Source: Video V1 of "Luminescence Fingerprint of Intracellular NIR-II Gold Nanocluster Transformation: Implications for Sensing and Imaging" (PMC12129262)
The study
The authors examine gold nanoclusters about 1.5 nm across, coated with two thiol ligands (MHA and HDT), that emit in the second near-infrared window (NIR-II). They test how biological surroundings, in cultured cells and in living mice, affect this emission.

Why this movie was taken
It records the early period (under 5 min) after nanoclusters in PBS are injected into the tail vein of an anaesthetised mouse. Signal is NIR-II fluorescence from the nanoclusters; the blue-to-white display appears to be false colour for intensity, with no key. Single panel; "25mm" probably means the 25 mm lens, the wider of two magnifications. The strain and setup are unsure: the text citing the video describes CD1 mice, 690 nm excitation and 100 µL at 4 mg/mL, but the file name and frame size fit the injection study (808 nm, 200 µL at 2 mg/mL, 500 ms exposure). No clock or scale bar; frame interval not stated.

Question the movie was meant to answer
Where does nanocluster signal appear in the body after intravenous injection, and how does it change over time?

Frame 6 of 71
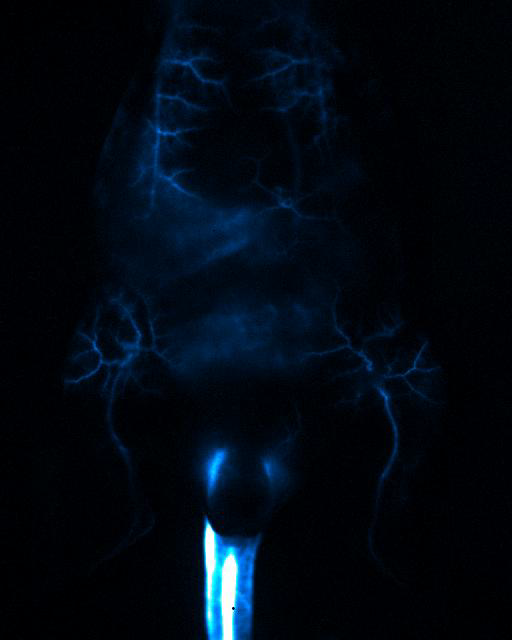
The nanoclusters are already in the systemic circulation, so this frame shows an early vascular phase. A tail-vein dose drains through the caudal vena cava to the right heart, crosses the lungs, and leaves the left heart in arterial blood. The body was dark until one frame ago, when the tail lit up; now branching vessels are lit in both hindlimbs and along the trunk wall, so some nanoclusters have made that passage. Their narrow, crisp outlines suggest mostly arterial filling, though one frame cannot separate arteries from veins.

The tail is by far the brightest region, with saturated lengthwise vessels, so much of the dose is probably still in or near the injected vein. The dark oval over the tail base is probably the scrotum, which would make this a ventral view. Two blurred streaks beside it are probably the tail veins running deeper into the pelvis.

Faint, diffuse bands in the middle and lower abdomen probably come from blood in deeper, artery-fed organs such as gut, blurred by overlying tissue. The uppermost abdomen, where the liver should lie, is still dark, as expected if most of its blood must first pass through gut and spleen.

The experiment now asks where the particles go. In other work, particles this small can leak from capillaries and pass the kidney filter into urine, whereas protein binding or clustering can keep them in blood or direct them to liver and spleen macrophages. Because surroundings can also alter their emission, brightness need not track concentration exactly.

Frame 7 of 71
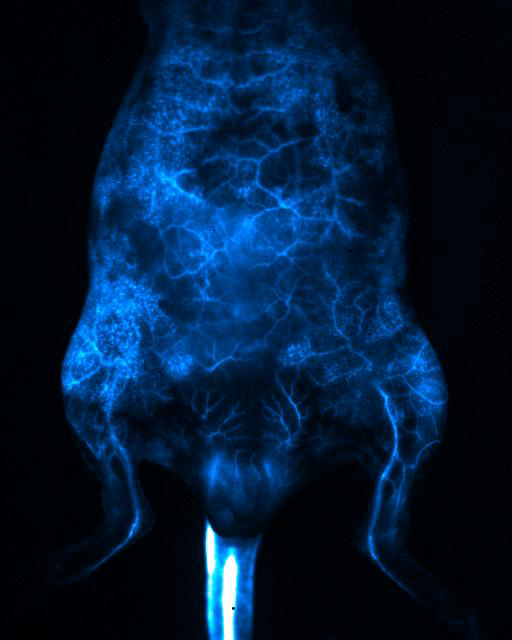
The nanoclusters have moved from the feeding vessels into the small-vessel beds of skin and superficial tissue. The trunk-wall and hindlimb branches lit earlier now sit within a much wider network, with fine branches across the belly and groin and filling down toward the feet. That order, trunks first and then finer branches, supports early arterial filling. A second vessel now runs beside the first in each lower leg, possibly a vein carrying the first return, though flow direction is not visible.

Dense bright puncta fill patches of flank, chest and thigh. They are probably capillary tufts in skin, perhaps around hair follicles, whose perfusion varies with hair-cycle stage. Rapid leakage or local brightening of the emission is possible, but the sharp vessels suggest most signal is still intravascular.

Deep abdominal signal also rises, without clear liver, kidney or bladder accumulation. The tail has begun to empty into the body: the brighter streak beside the scrotum fades and the vein along the tail's edge falls below saturation over more of its length. The central tail vessel stays saturated, so delivery is likely to continue.

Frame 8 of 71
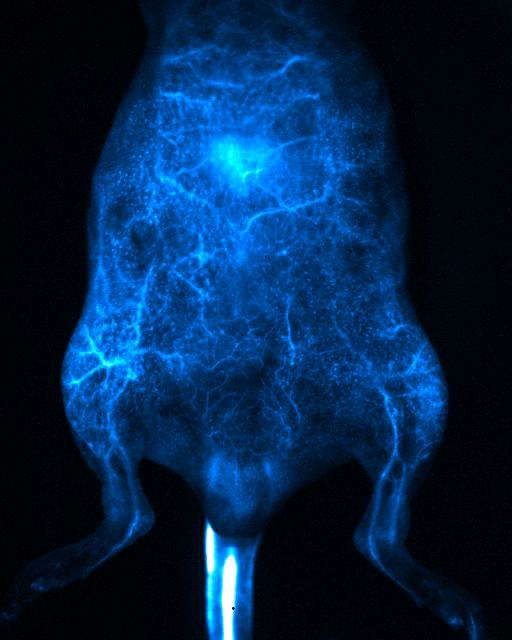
The nanoclusters have passed from the arterial phase into capillaries and probably skin veins, while a deep organ lights up. Several branching vessels on the belly and groin have dimmed, leaving a finer mesh, and other trunks have brightened, notably a star of converging branches on one thigh. This exchange fits a bolus leaving arteries and collecting in veins, though flow direction remains unseen. The densest patch of puncta has dimmed only slightly, while the darker skin around it and across the groin has filled, so the speckle looks more even. Capillary beds are probably filling at different times; leakage in so short a time would be hard to tell from this. Signal has also reached the toes.

A diffuse glow now sits at the midline of the upper abdomen, probably liver seen where the overlying wall is thin. The liver gets most of its blood from the portal vein, after passage through gut and spleen, so it should brighten after the arteries. The heart is less likely, as it should have lit before them. This glow may be blood filling, early uptake or brighter emission in liver; one frame cannot separate these. The bladder shows no clear signal.

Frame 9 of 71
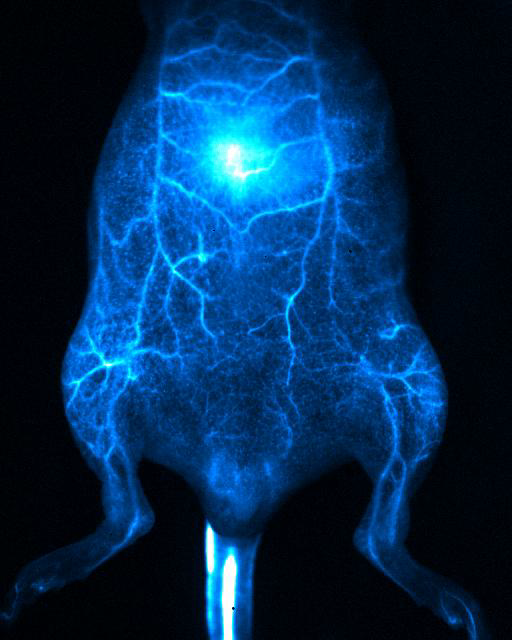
The nanoclusters are now draining from skin capillaries into superficial veins. A long trunk down each side of the belly and chest has filled, probably the connected lateral thoracic and superficial epigastric veins. Several of their side branches were already lit while the trunks were faint and broken. Filling from branches to trunk is the reverse of the earlier arterial order and strongly supports venous return, though not which way each trunk drains, toward armpit or groin. The opposite thigh now shows a similar converging star. The densest skin patch dims a little and the fine groin mesh loses contrast, as expected while arteries and capillaries empty into veins. Groin skin as a whole still brightens, however, so slower beds are filling there and washout is not yet general.

The upper-abdominal glow has brightened and spread, saturating at its centre, where a skin vein overlies it. This fits liver filling as portal blood arrives. Macrophage uptake or locally enhanced emission could contribute, and persistence after the vessels fade would favour retention. The bladder still shows no distinct signal.

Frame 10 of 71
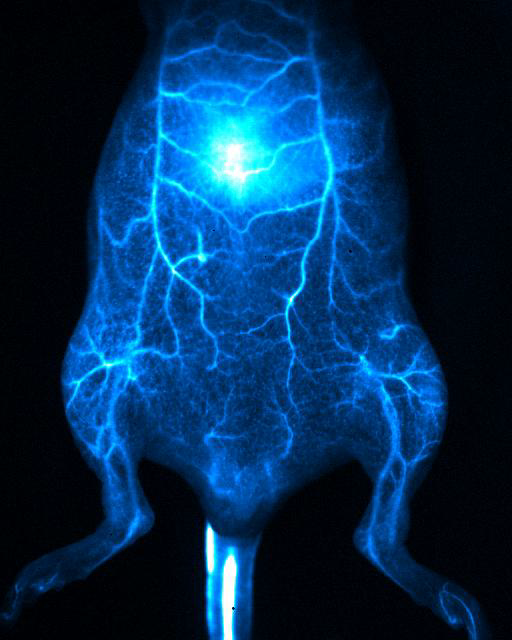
The venous phase is spreading into slower-draining skin of the lower belly and groin. Small vessels beside the scrotum and prepuce, barely traceable before, now form short branching trees, while the belly trunks brighten and their lower tributaries become continuous. Skin speckle fades on one flank and on the thighs, so capillary blood there is probably emptying into these veins. The later filling of the groin may reflect longer or slower capillary paths.

On one flank, a vein linking the lateral trunk to the converging vessels of the thigh can now be followed for most of its length. This suggests the trunk and thigh veins are connected, as on the other flank. Both ends were already lit and all parts brightened together, so the vein gives no sign of whether blood drains toward the thigh or toward the chest.

The presumed liver glow widens modestly, consistent with continued portal filling, though its saturated centre hides the true rise. Because the veins remain bright, retention cannot yet be distinguished from blood content. No distinct bladder signal appears.

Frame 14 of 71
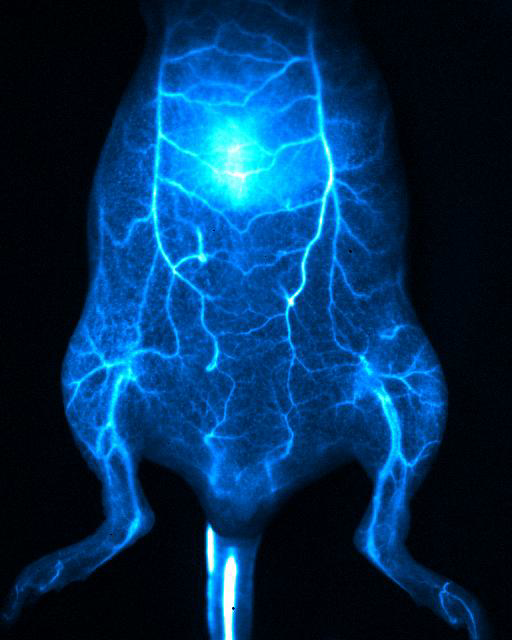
The nanoclusters are now returning from slower, probably longer routes through the hindlimbs and groin. In both thighs the main trunk, probably the femoral or saphenous vein with its companion artery, brightens steadily, while on one thigh the converging skin branches beside it dim. Skin blood with a short path seems to be washing out there as blood from deeper muscle or the lower leg arrives, though stronger mixing or deeper inflow could look similar. The groin and scrotal trees also join into continuous veins, and the lower belly trunk brightens. Skin of the groin and lower belly brightens slightly, so its slower beds are still filling.

The presumed liver glow stays strong, but its saturated centre shrinks. This suggests that at least part of the earlier peak was nanoclusters passing through in blood rather than held by macrophages; a fall in emission could contribute. The remaining glow cannot yet be called retention, because nearby veins are still bright.

The vein along the tail's edge keeps fading and is saturated only near the tail base, so the injected dose is draining from it; the central tail vessel is still saturated. No distinct bladder signal appears.

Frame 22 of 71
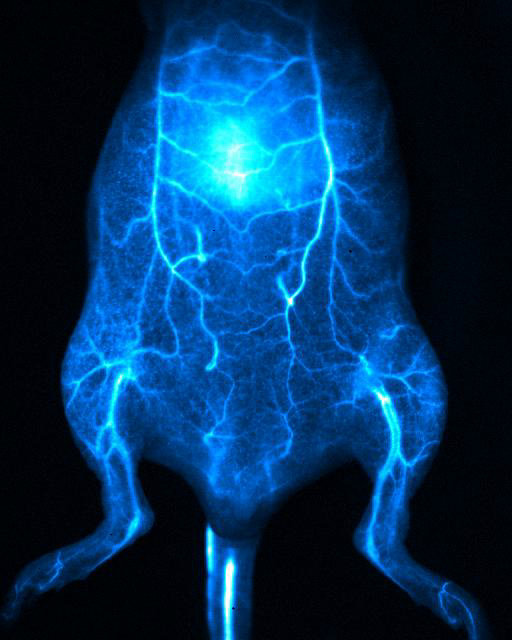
The nanoclusters are approaching an even mix throughout the blood, so the first-pass bolus is largely over. Most belly, flank and foot vessels hold nearly the same brightness as before, in contrast to the rapid arterial-to-venous exchange earlier. Repeated passage through the heart and lungs would smooth out the bolus in this way.

Slower compartments still change. The tail vein along the edge loses its last saturated stretch and the central vessel now starts to fall below saturation too, so the remaining injected dose is draining from both, although a fall in emission could add to this. In one thigh the paired trunks brighten further near the groin, and a short tributary of the lower belly vein fills in, consistent with late return from slow-draining tissue. Skin of the lower belly and groin also brightens a little while the belly trunks dim slightly, probably as capillary beds approach the level of the large vessels.

The presumed liver glow holds nearly steady, and faint patches strengthen slightly across the lower chest. With vessels also nearly steady, this fits blood content as well as retention. Vessel outlines stay sharp and no distinct bladder signal appears, so no widespread leakage or urinary accumulation is evident yet.

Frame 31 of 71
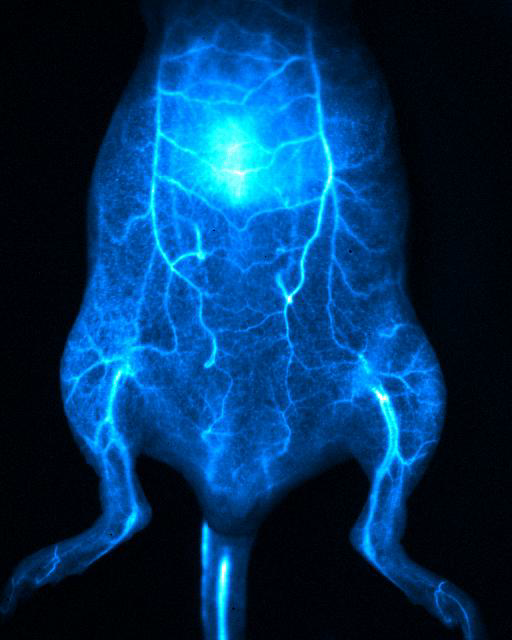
The nanoclusters now circulate as a nearly uniform blood label, with the tail still slowly giving up the remaining dose. The belly, flank and foot vessels keep their pattern, with no new branch filling, which supports the earlier view that first-pass transit is largely over. The tail vessels continue to fade and almost none of their length is saturated now. With body vessels nearly steady, this points to local drainage more than a general loss of emission. The hind foot and tail shift slightly, so small flickers in the tail partly reflect its position.

The belly trunks dim by a few percent while flank, groin and lower-belly skin becomes faintly brighter, so vessels stand out less, most clearly on one flank. Capillary mixing could even out the signal this way; slow leakage into the tissue is another possibility, although the outlines remain sharp.

The presumed liver glow persists with little change, perhaps slightly weaker at its centre. This shows no clear progressive uptake. The bladder still shows no distinct signal.

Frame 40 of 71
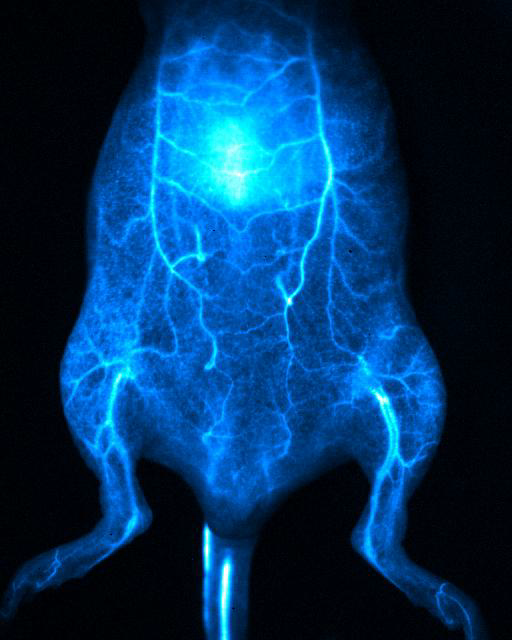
A fresh portion of the dose has moved up the tail, so the tail is also emptying in pulses on top of its slow drainage. The vein along the tail's edge brightened abruptly to saturation near the tail base at frame 35 and has since partly faded. The central vessel followed two to three frames later, rising more gently and staying bright through this frame. Each vessel rose while body veins did not, which argues against a general rise in emission or blood level. The nanoclusters probably came from a pool further down the tail and reached the two vessels by different paths. The hind foot and tail shifted just as the pulse began, so movement or handling may have released it; a change in flow, vessel tone or pressure at the injection site is also possible.

No second arterial-to-venous wave follows in the body, so this pulse was probably small and diluted by blood already carrying the label. Vessels keep their pattern, but flank skin continues to brighten and is now slightly above its first-pass peak while belly trunks dim slightly. Label passing through capillaries on a falling blood level should not do this unless skin holds more blood, so slow leakage into skin becomes more likely.

The presumed liver glow is essentially unchanged, giving no clear sign of growing uptake, and no distinct bladder signal appears.

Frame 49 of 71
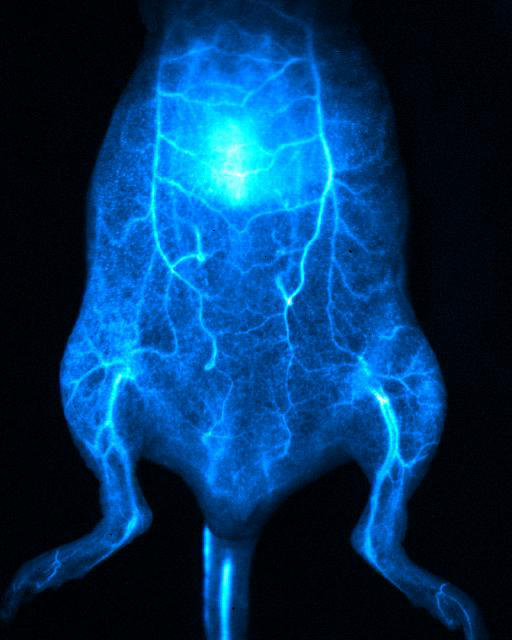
The tail veins are clearing the pulse released earlier, while the label in the body keeps shifting slowly from large vessels toward skin. Both the edge vein and the central vessel fade progressively, the edge vein back to its level before the pulse and the central one slightly below it. With no new pulse and body veins falling only slightly, local washout by label-poorer blood explains this better than a general loss of emission. The remaining tail dose is probably too small to raise the level in the whole blood volume noticeably.

Trunks in the belly, thighs and feet keep their pattern and sharp edges, so much of the label is still in vessels. Flank, groin and lower-belly skin brightens by a few percent more, and the fine flank veins stand out less against it. Nanoclusters may be leaking slowly into the tissue between vessels, or skin capillaries may be holding more blood as anaesthetised vessels relax. The body is nearly motionless now, so movement does not explain the trend.

The presumed liver glow holds level. Blood content, a little retention and the brighter skin above it could each contribute. No distinct bladder signal appears.

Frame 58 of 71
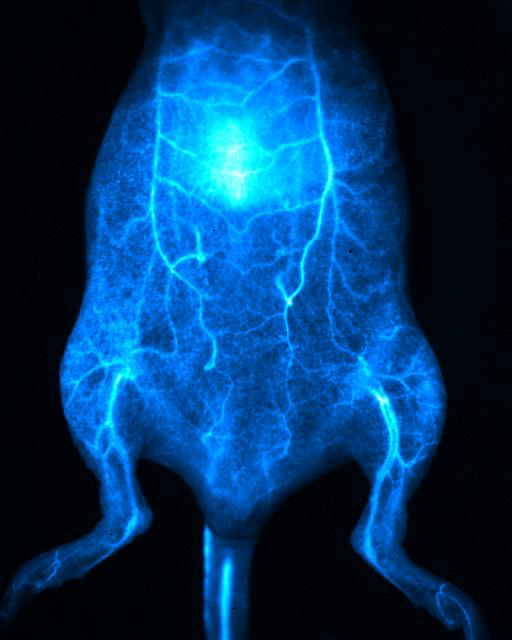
The nanoclusters keep redistributing slowly, with no new vessel filling or emptying in the belly, thighs or feet. Arterial delivery and venous return now carry almost equally labelled blood, so continued flow no longer changes the vessel pattern. The tail veins dim slightly further and then level off without another pulse, which suggests that most of the local dose has washed out.

Flank, thigh and groin skin becomes a little brighter again while belly and thigh trunks lose a percent or two. The finest flank veins therefore sink further into their surroundings, although larger vessels keep crisp edges. A gradual, continuous change of this kind fits slow leakage into interstitial fluid. Wider skin capillaries or brighter emission in tissue could look similar, though neither by itself explains the dimmer trunks. Flank puncta vary slightly from frame to frame without becoming lastingly sharper, so the gain is spread through the skin and shows no separate collection at the puncta.

The presumed liver glow holds level while nearby veins dim slightly; this is too small a difference to call uptake, particularly under brightening skin. The bladder shows no distinct signal; the kidneys lie too deep in this view to exclude early filtration.

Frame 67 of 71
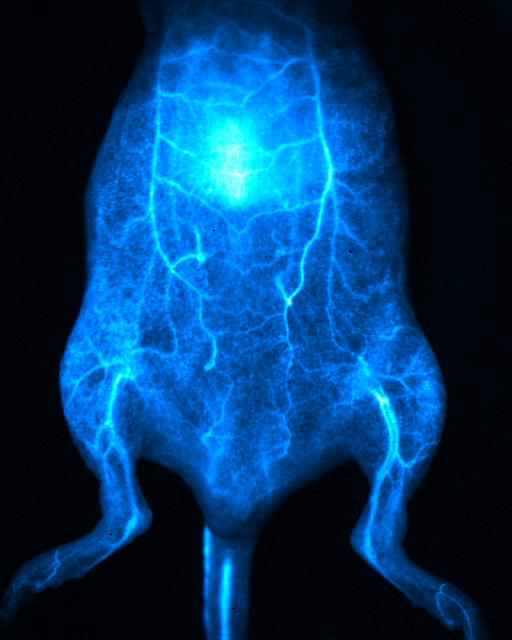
The nanoclusters continue to gain in skin while the large veins lose a little, with no vessel newly filling or emptying in the belly, thighs or feet. Flank skin brightens by a further few percent and its fine veins lose more contrast. The body hardly moves, so this is probably a real transfer or a change in skin blood volume. The tail veins no longer change and are no brighter than the brightest belly trunks, so they probably now carry mostly ordinary circulating blood.

Loss from the blood therefore seems slow, but it is not absent: belly trunks have dimmed gradually across several intervals. Some of that may be leakage into skin, some filtration or uptake elsewhere, and a change in emission could hide or mimic part of it. In other work, particles under 3 nm can be filtered quickly by the kidney (PMC10695915), and one glutathione-coated cluster filled the bladder by 1 h (PMC4345316). Here the suprapubic region shows only a diffuse rise like that of nearby skin, without a bladder outline. Binding to plasma proteins may slow filtration and leakage, but the movie cannot show binding.

The presumed liver glow holds level as the veins dim, so blood content remains a possible explanation but a small retained part cannot be excluded.

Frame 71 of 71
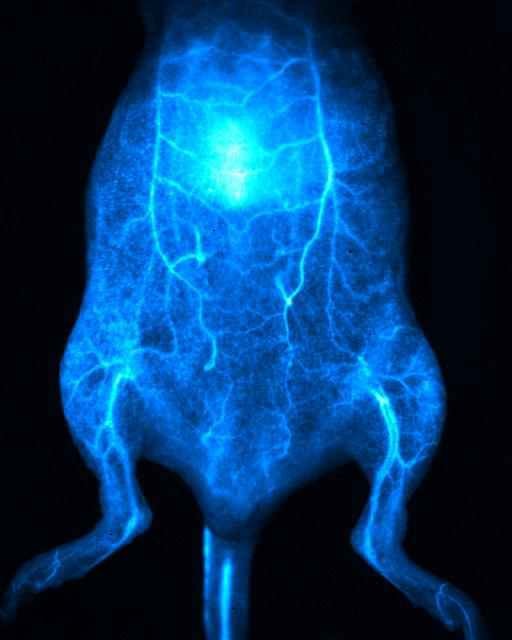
The nanoclusters end the movie still bright in the vessels, but with a growing share of signal in the skin between them. Over these last few frames no vessel in the belly, limbs or tail visibly fills or empties, and the skin gains only slightly.

Across the whole movie, the signal went from arteries through skin capillaries into veins, then evened out as blood recirculated and the tail released its remaining dose. After that, flank skin brightened by roughly 30% between frames 22 and 71 and groin, thigh and lower-belly skin by nearly 20%, while belly trunks dimmed by about 6-11%. Flank skin finished brighter than when the first bolus crossed it. Opposite changes in skin and veins rule out a uniform change in illumination or emission, and fit slow leakage best, although a larger skin blood volume or altered emission in tissue remains possible. Sharp large vessels show that much of the label is still in blood.

The presumed liver glow stayed nearly level while the veins fell, so blood content plus brighter overlying skin can explain it, but some uptake could be hidden. The bladder still shows no distinct signal. Telling retention from blood content would need later imaging, once the vessels have faded, and organ measurements of gold that do not depend on emission.

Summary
A tail-vein dose reaches the right heart, crosses the lungs and is pumped out in arterial blood. No clock is shown, so times are frame numbers (whole movie under 5 min). The tail lit at frame 5. At frame 6, nanoclusters filled branching vessels, probably arteries, in the hindlimbs and trunk wall, while the liver region was still dark. By frame 7 they had entered fine skin networks and puncta, probably capillaries. Over frames 8-10 converging trunks on the thighs, belly and chest filled as arterial branches lost contrast, which fits venous return. A deep upper-abdominal glow, probably liver, appeared at frame 8 and saturated by frame 9; its saturated centre had shrunk by frame 14. Slower groin and hindlimb routes filled through frame 22, after which recirculation evened out the label. The tail drained from the start, gave one extra pulse at frame 35, and levelled off after about frame 53. From 22 to 71 the vessel pattern held, but flank skin brightened by about 30% and other skin by nearly 20%, while belly trunks dimmed by about 6-11%.

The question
The movie answers this partly. It clearly shows signal in limb and trunk vessels (frame 6), skin networks (7-8), superficial veins and the presumed liver (8-10), then a slow shift from large vessels toward skin (22-71). The tail is brightest early and fades to the level of body veins. No distinct bladder signal appears, and the kidneys cannot be assessed in this ventral view. Much of the label clearly remains in vessels, but rising skin and falling veins make slow leakage likely. The movie does not separate liver retention from blood content: the glow stays level as veins dim, but the vessels never clear and skin above it brightens. Nor does it separate nanocluster amount from emission strength, or give rates.

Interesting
1. Between frames 22 and 71, flank skin brightens past its first-pass peak and fine flank veins lose about a third of their contrast. Nanoclusters may be leaking slowly, or skin may be holding more blood. The body was almost motionless after frame 37, so the change is real; its cause is uncertain. Co-injecting a large vascular dye that stays in blood, and sectioning skin, would test leakage.

2. The vein along the tail's edge brightened abruptly at frame 35, and its central neighbour rose two to three frames later, just as the tail and foot shifted. Trapped dose was probably released by movement, handling or altered flow. I am confident of the pulse, not the trigger. Imaging the whole tail with a saline flush or tail warming would test this, and would show whether slow delivery distorts early kinetics.

3. Skin puncta were patchy at frame 7, in flank, chest and thigh, then evened out as the skin between them filled. Perfusion may differ among hair follicles with hair-cycle stage. The patchiness is clear, but the link to follicles is a guess. Imaging skin at synchronised hair-cycle stages, with vessel and follicle staining, would test it.

